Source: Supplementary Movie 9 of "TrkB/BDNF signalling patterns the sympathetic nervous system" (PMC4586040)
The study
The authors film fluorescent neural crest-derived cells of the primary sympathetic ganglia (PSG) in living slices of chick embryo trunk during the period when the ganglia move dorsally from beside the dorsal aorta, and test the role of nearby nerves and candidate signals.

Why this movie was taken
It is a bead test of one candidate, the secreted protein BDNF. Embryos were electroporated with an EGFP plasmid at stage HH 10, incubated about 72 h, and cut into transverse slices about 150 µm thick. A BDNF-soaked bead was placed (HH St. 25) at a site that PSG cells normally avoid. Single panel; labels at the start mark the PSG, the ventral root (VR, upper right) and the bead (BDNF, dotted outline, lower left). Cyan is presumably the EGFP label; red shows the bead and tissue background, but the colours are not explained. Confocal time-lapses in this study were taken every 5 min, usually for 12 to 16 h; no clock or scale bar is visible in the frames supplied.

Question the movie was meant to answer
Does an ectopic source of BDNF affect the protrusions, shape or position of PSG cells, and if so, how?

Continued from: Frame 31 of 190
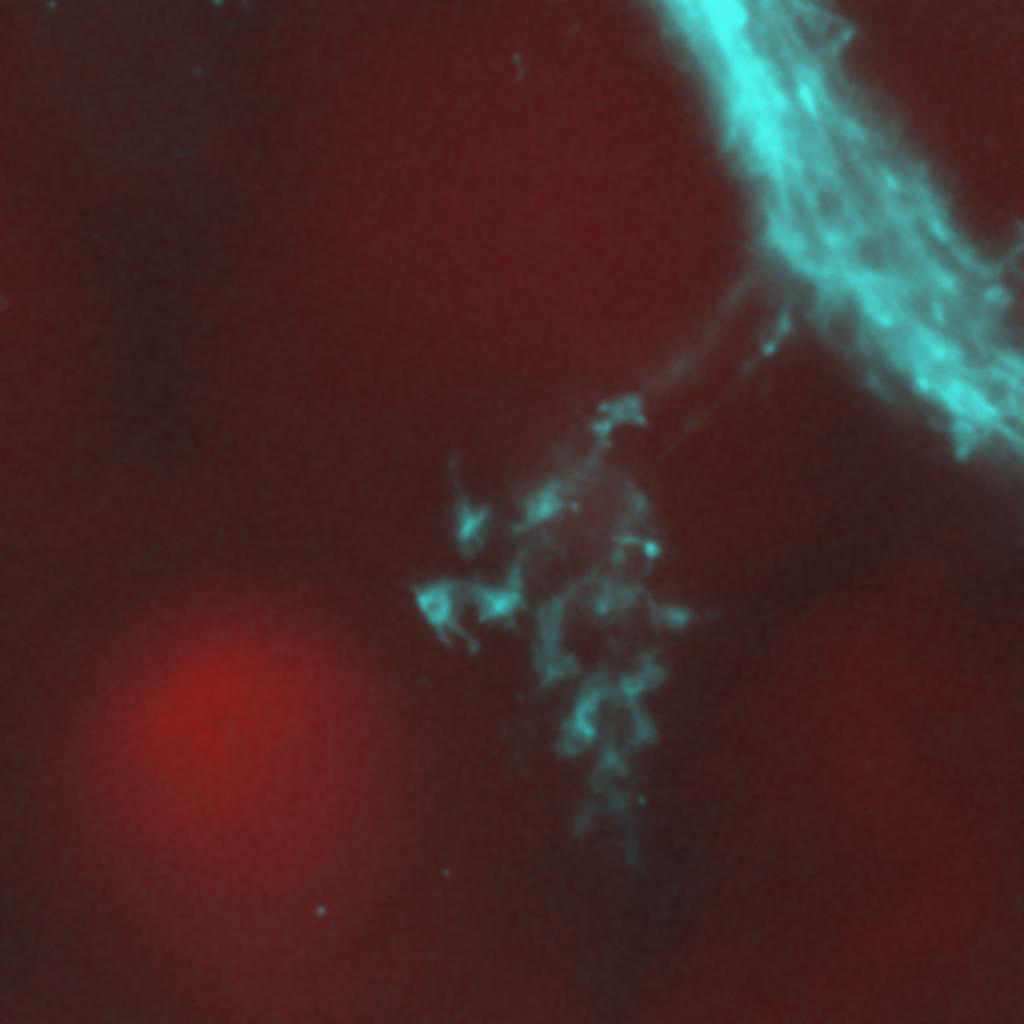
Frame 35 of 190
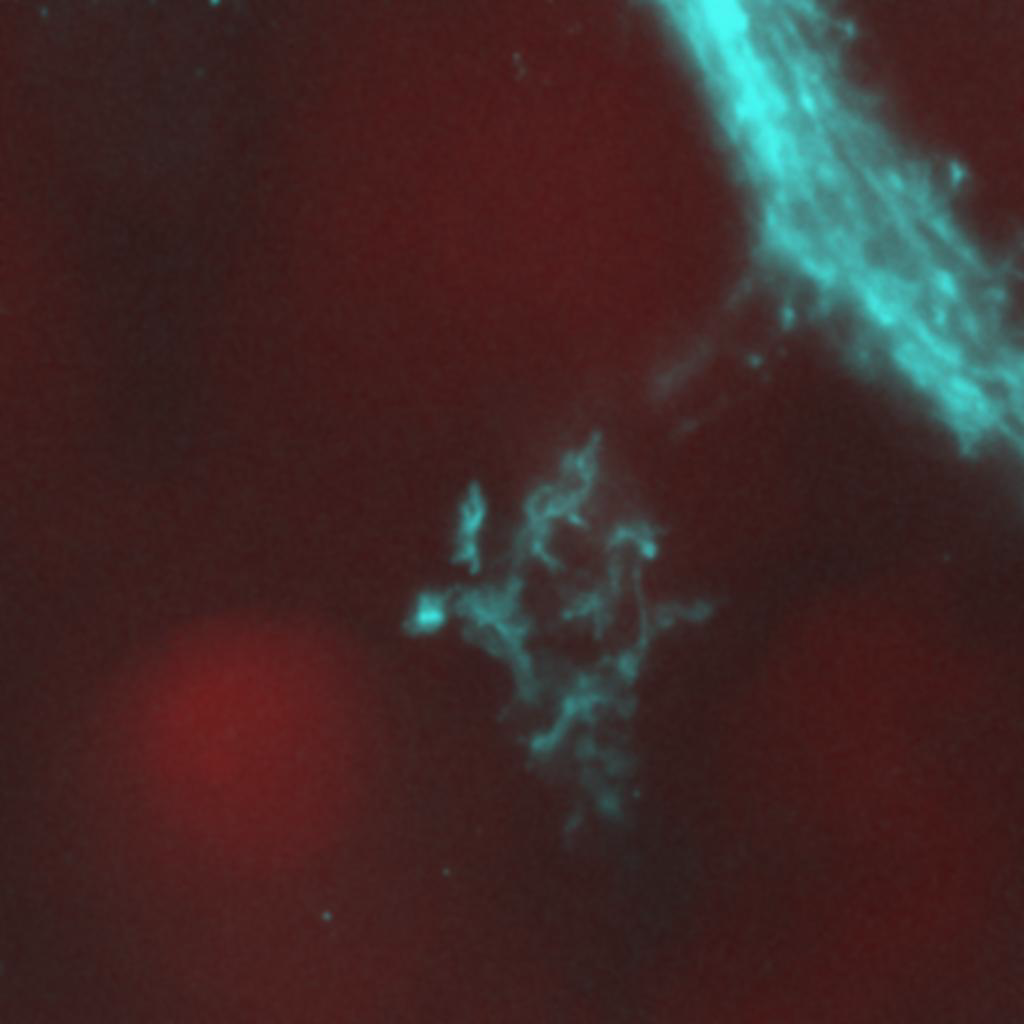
The PSG cell nearest the bead is rounding up and may be dividing. It draws in its processes to become a hollow-looking ring, then a smooth sphere. Next it lengthens along the bead's margin, with a bright transverse band that persists as a blunt edge re-spreads toward the bead. That sequence fits mitotic rounding followed by new membrane between daughters, and sympathetic neuroblasts are known to divide. Two separating daughters are not yet visible, so a contracted cell folding its membrane remains possible. If it is mitosis, the collapse at frame 31 was probably its onset rather than a failed response to BDNF.

Its neighbour spreads into a broad sheet and meets a smooth lamella from deeper in the ganglion, forming a continuous labelled band. The cell nearest the root merges with the group and its dorsal tip draws back, opening a gap to the ramus strand. This retreat is not specifically toward the bead: the far-side cell thickens its process pointing away, while the ventral group extends a short arm bead-ward.

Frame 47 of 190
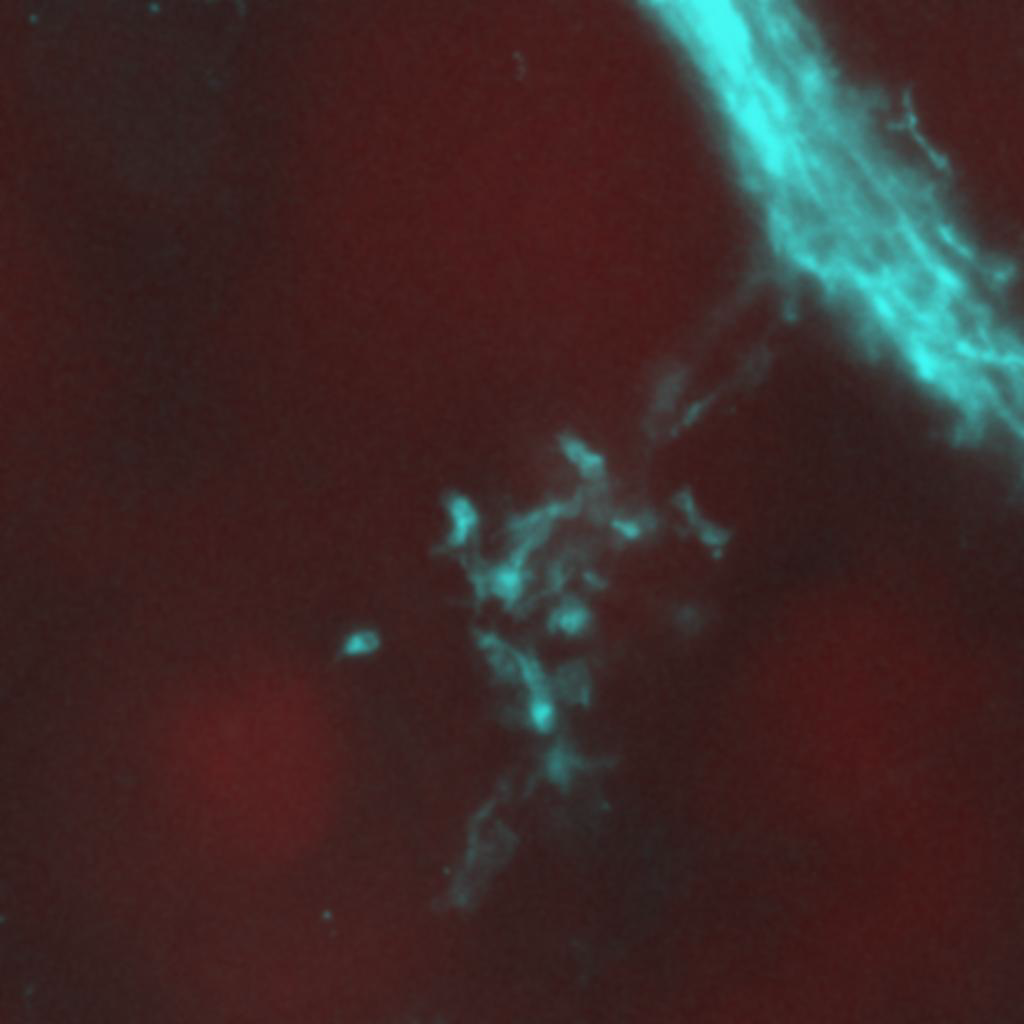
The PSG cell nearest the bead breaks away from the ganglion, the first clear translocation toward BDNF territory. It stretches into a tapered process aimed at the bead's near edge, its bulk moves forward while a thin thread ties it to the group, and the thread is then gone. The sequence fits actin-driven extension, forward flow of the body and rear detachment, probably with weakened adhesion. The advance is fast, then nearly stalls: the cell recoils slightly, becomes a spindle and ends compact, its fine tip facing the bead.

The departing cell carries only about half the EGFP signal of the rounded cell seen at frames 33–34, and its thread ended on a labelled body at the ganglion's edge. It may therefore be one daughter of a division, with the sister left in the group, although overlap with the neighbour keeps this uncertain. TrkB signalling could drive the advance, but one cell without a control bead cannot prove it.

The other cells do not follow as a body. The dorsal neighbour extends away from the bead, rounds up, then re-extends toward the group. The ventral cells gather into a star and spread a thin lamella that narrows into a long process, reaching ventrally and toward the bead's side but not into the bead.

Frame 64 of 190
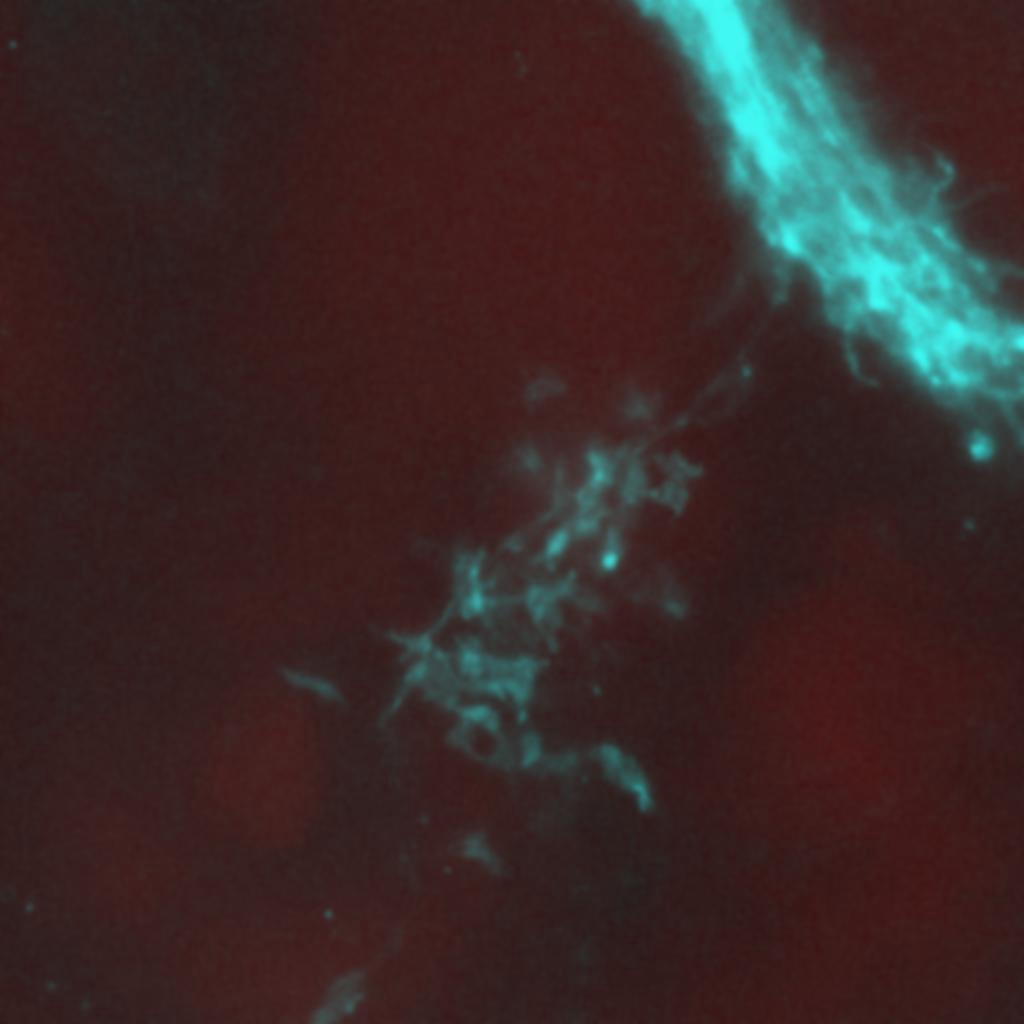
The PSG is now biased toward the bead as a group, not only through one cell. Its bead-side edge sharpens into a point, then fans into several thin processes, and the labelled bodies behind fill in more slowly. The front survives although single tips come and go, so the lasting response is a shifted, adherent edge, as expected if TrkB signalling biases actin assembly. This updates my frame 47 view that the others do not follow.

The detached cell stretches, throws a tail back toward the group, curls, spreads into a star and re-forms a spindle, gaining only slight ground along the bead's dorsal side. It is motile but still not docked.

Other cells disagree: the faint ventral cell separates and migrates ventrally past the bead, while an arm beside it extends away. The far-side cell moves dorsally and the group rejoins the ramus strand, so the ganglion lengthens toward both root and bead. Without a control bead, general spreading remains possible.

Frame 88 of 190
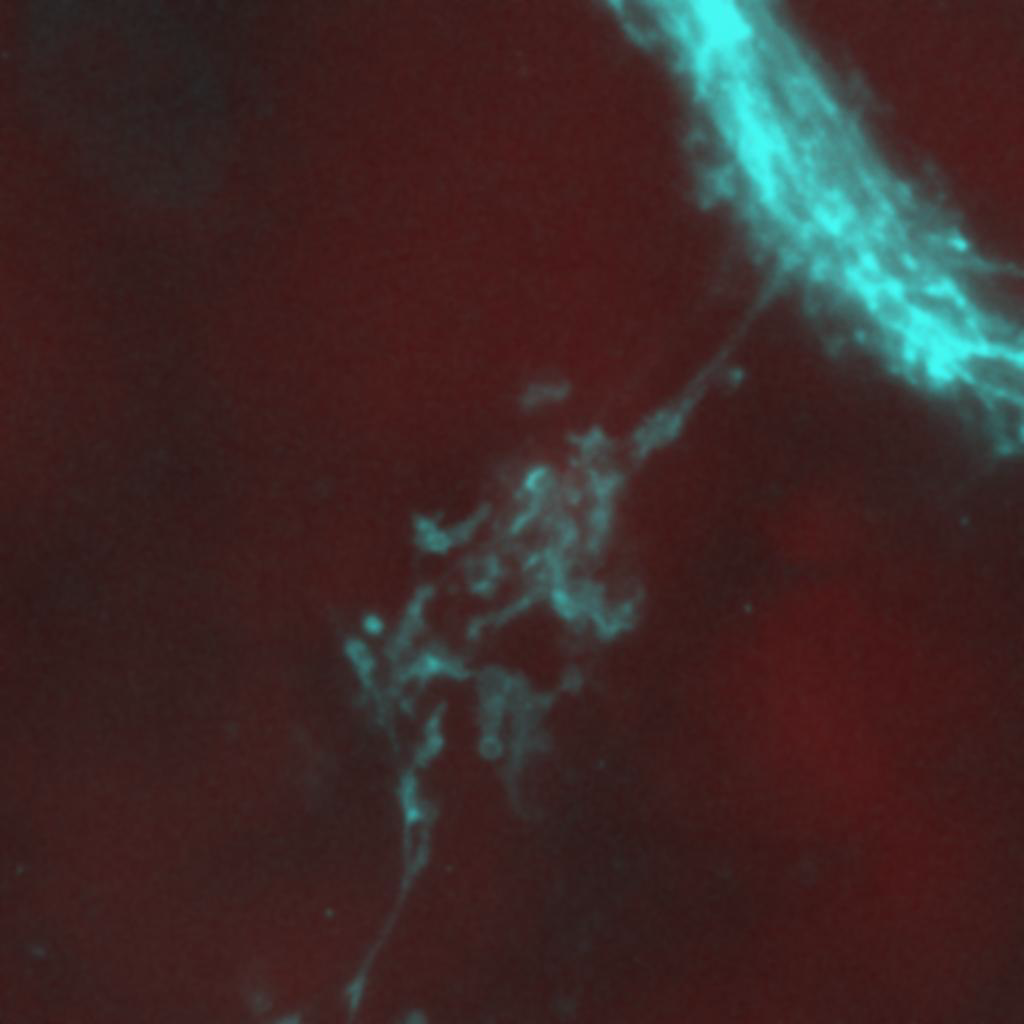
The PSG is being drawn out in two directions at once. On the root side, a compact cell leaves the ganglion's edge, touches the ramus strand with a forked process, then aligns along it as a slender spindle. The strand meanwhile becomes a straighter, clearer link to the root. This suggests adhesion and contact guidance along axons, and it is the normal dorsal route.

On the bead side, the detached spindle stays apart from the group. It drifts ventrally over the bead's near flank and blurs, probably because it leaves the focal plane, so its breakaway looks lasting. A different cell, with a knobbed process, reaches out from the bead-facing edge, shortens and draws back, while that edge keeps its ground. From it a labelled process grows ventrally, briefly loops, then lengthens quickly into a thin thread with cell bodies behind it. The thread curves closely along the bead's near margin, in the direction the earlier ventral migrant took. BDNF may promote elongation and motility here, but guidance along the bead's surface or by neighbouring cells fits too. The ganglion itself loosens into two clusters, then relinks through thin processes.

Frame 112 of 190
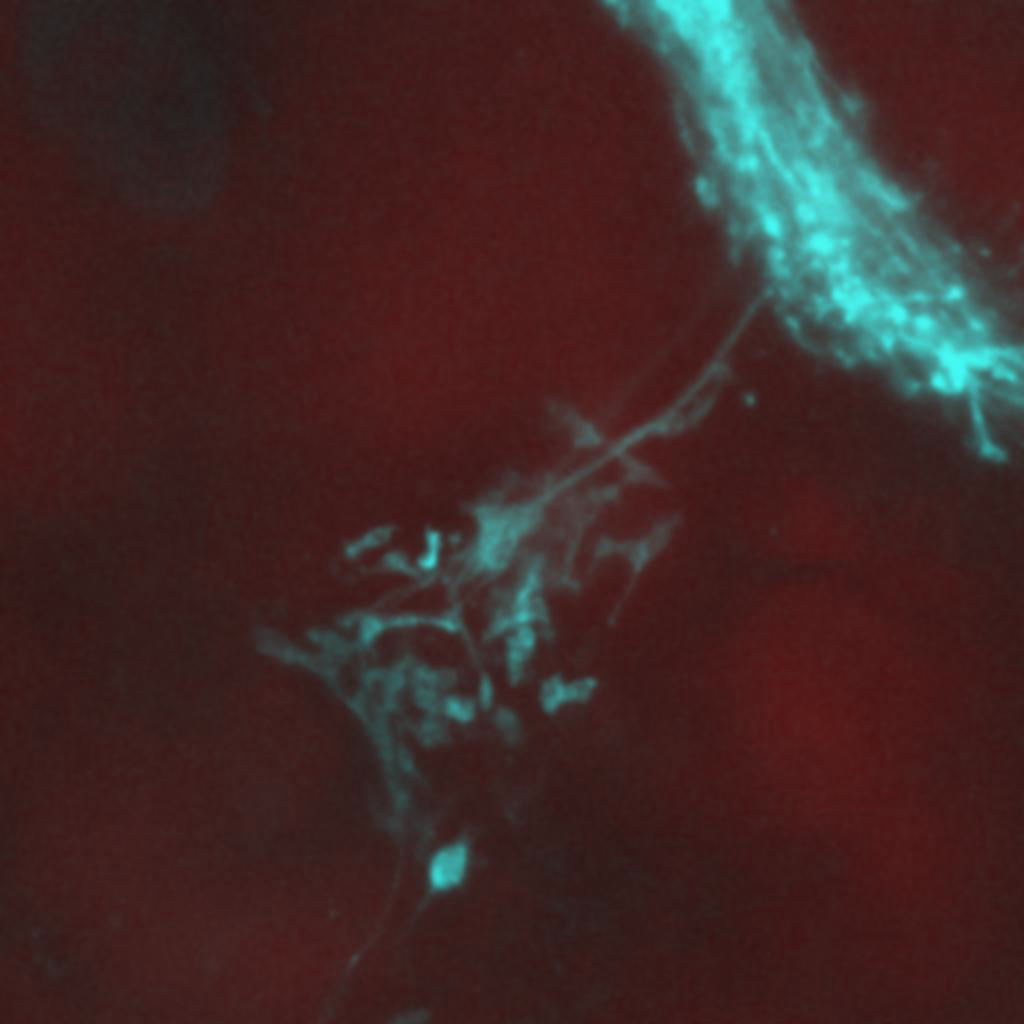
The PSG is strengthening its link to the root while lining the near side of the bead, so it looks like a ganglion under two influences. The ramus strand now runs as a straight shaft into the ganglion's core, with a fainter parallel fibre beside it. The spindle cell does not climb steadily along the strand: it slips back toward the ganglion, and later labelled processes extend along the shaft again. Axon bundling with crest cells adhering to it would explain both, though extra EGFP-filled processes could also thicken the strand.

On the bead side, labelled cells merge by about frame 102 into a continuous band that curves along the bead's near margin, so they are now probably in contact with its surface. A tapered process at the dorsal end of this band appears by frame 100 and is still outstretched, outlasting the early probes. TrkB signalling or adhesion to the bead could each stabilise such an edge.

Ventrally, a star-shaped cell leaves view, and another cell spreads a broad lamella at the end of the band. It then pulls in to a spindle and, one frame later, to a bright compact body with little change in total signal. That speed fits rounding for division. A cell at the ganglion's far edge also rounds into a sphere, then lengthens into two joined lobes, while another there elongates away from the bead.

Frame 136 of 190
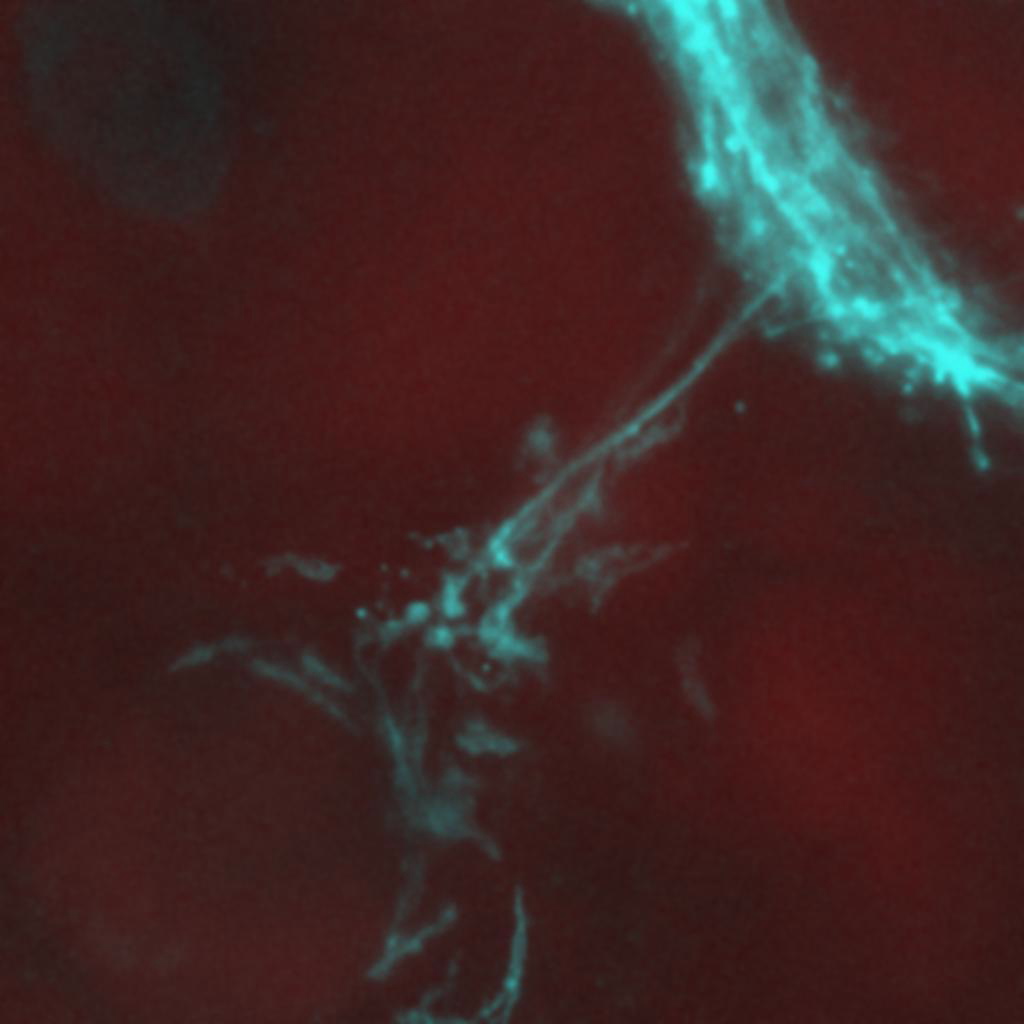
The PSG is dispersing in several directions, with its remaining core stretched along the ramus. Ventrally, the bright compact cell divides: it becomes a sphere, one frame later two touching bodies, then two spread cells joined for a few frames by a thin thread, each with about half the label. Dividing cells are therefore among those leaving the ganglion. The daughters part at once: one moves ventrally as a slender, later forked cell, and the other turns back dorsally and curls up. The second daughter, although it touches neighbours on the way, is probably the cell that then extends ventrally, detaches and follows as a slender, curved form, perhaps guided by shared matrix or by its sister.

On the bead side, slender cells reach farther outward but curve along the bead's dorsal margin. BDNF may promote their elongation, while contact guidance sets their path. Against pure attraction, the far-side cell extends away from the bead, breaks free, rounds up and re-elongates.

In the core, labelled strands align with the straightened ramus, consistent with adhesion to axons. A bright cell at its bead-side edge becomes ring-like, then gives way to small spheres and scattered dots. This suggests blebbing and possibly apoptosis, perhaps from imaging stress, though no death marker is available.

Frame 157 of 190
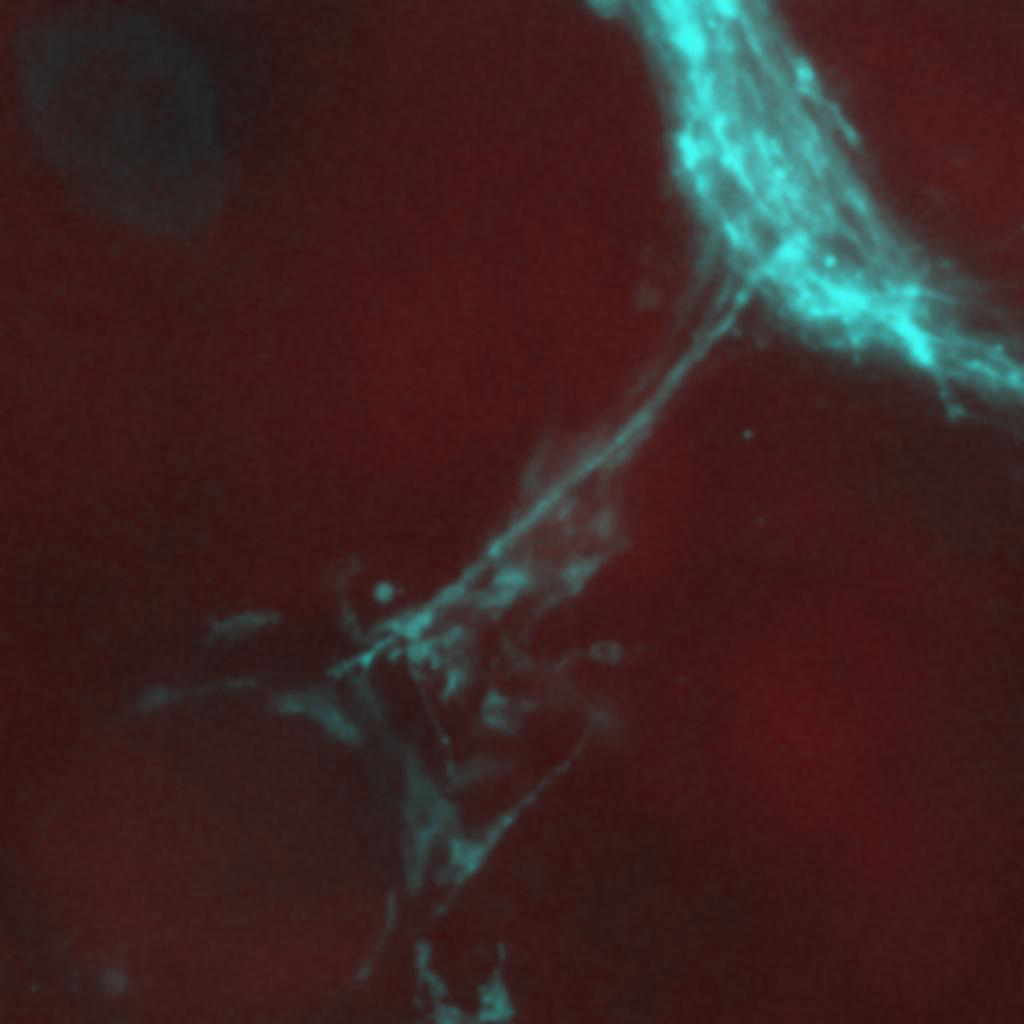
The ramus strand now runs straight through the core of the PSG and projects a tapered tip from its bead-side edge. The bright end first sharpens within the core, then the shaft advances along its own axis. This looks like axon extension guided along the strand, though an aligned crest cell at its end could look the same. BDNF can promote axon growth, but the tip continues an existing path rather than turning toward the bead. Labelled core cells gather along the shaft's ventral side, supporting adhesion to it, while its base at the root spreads into several fine fibres, consistent with bundling.

Bead-side cells keep their processes, with a broader body now behind them, but still follow the dorsal margin. Ventrally, a star-shaped cell becomes a spindle, then quickly extends a long thin process back dorsally, away from the bead, while the earlier migrants largely leave view. The scattered dots from frame 136 mostly disappear, leaving one sphere; debris clearance is possible, but apoptosis remains unproven. Elongation is widespread, and its direction seems set mainly by local substrates.

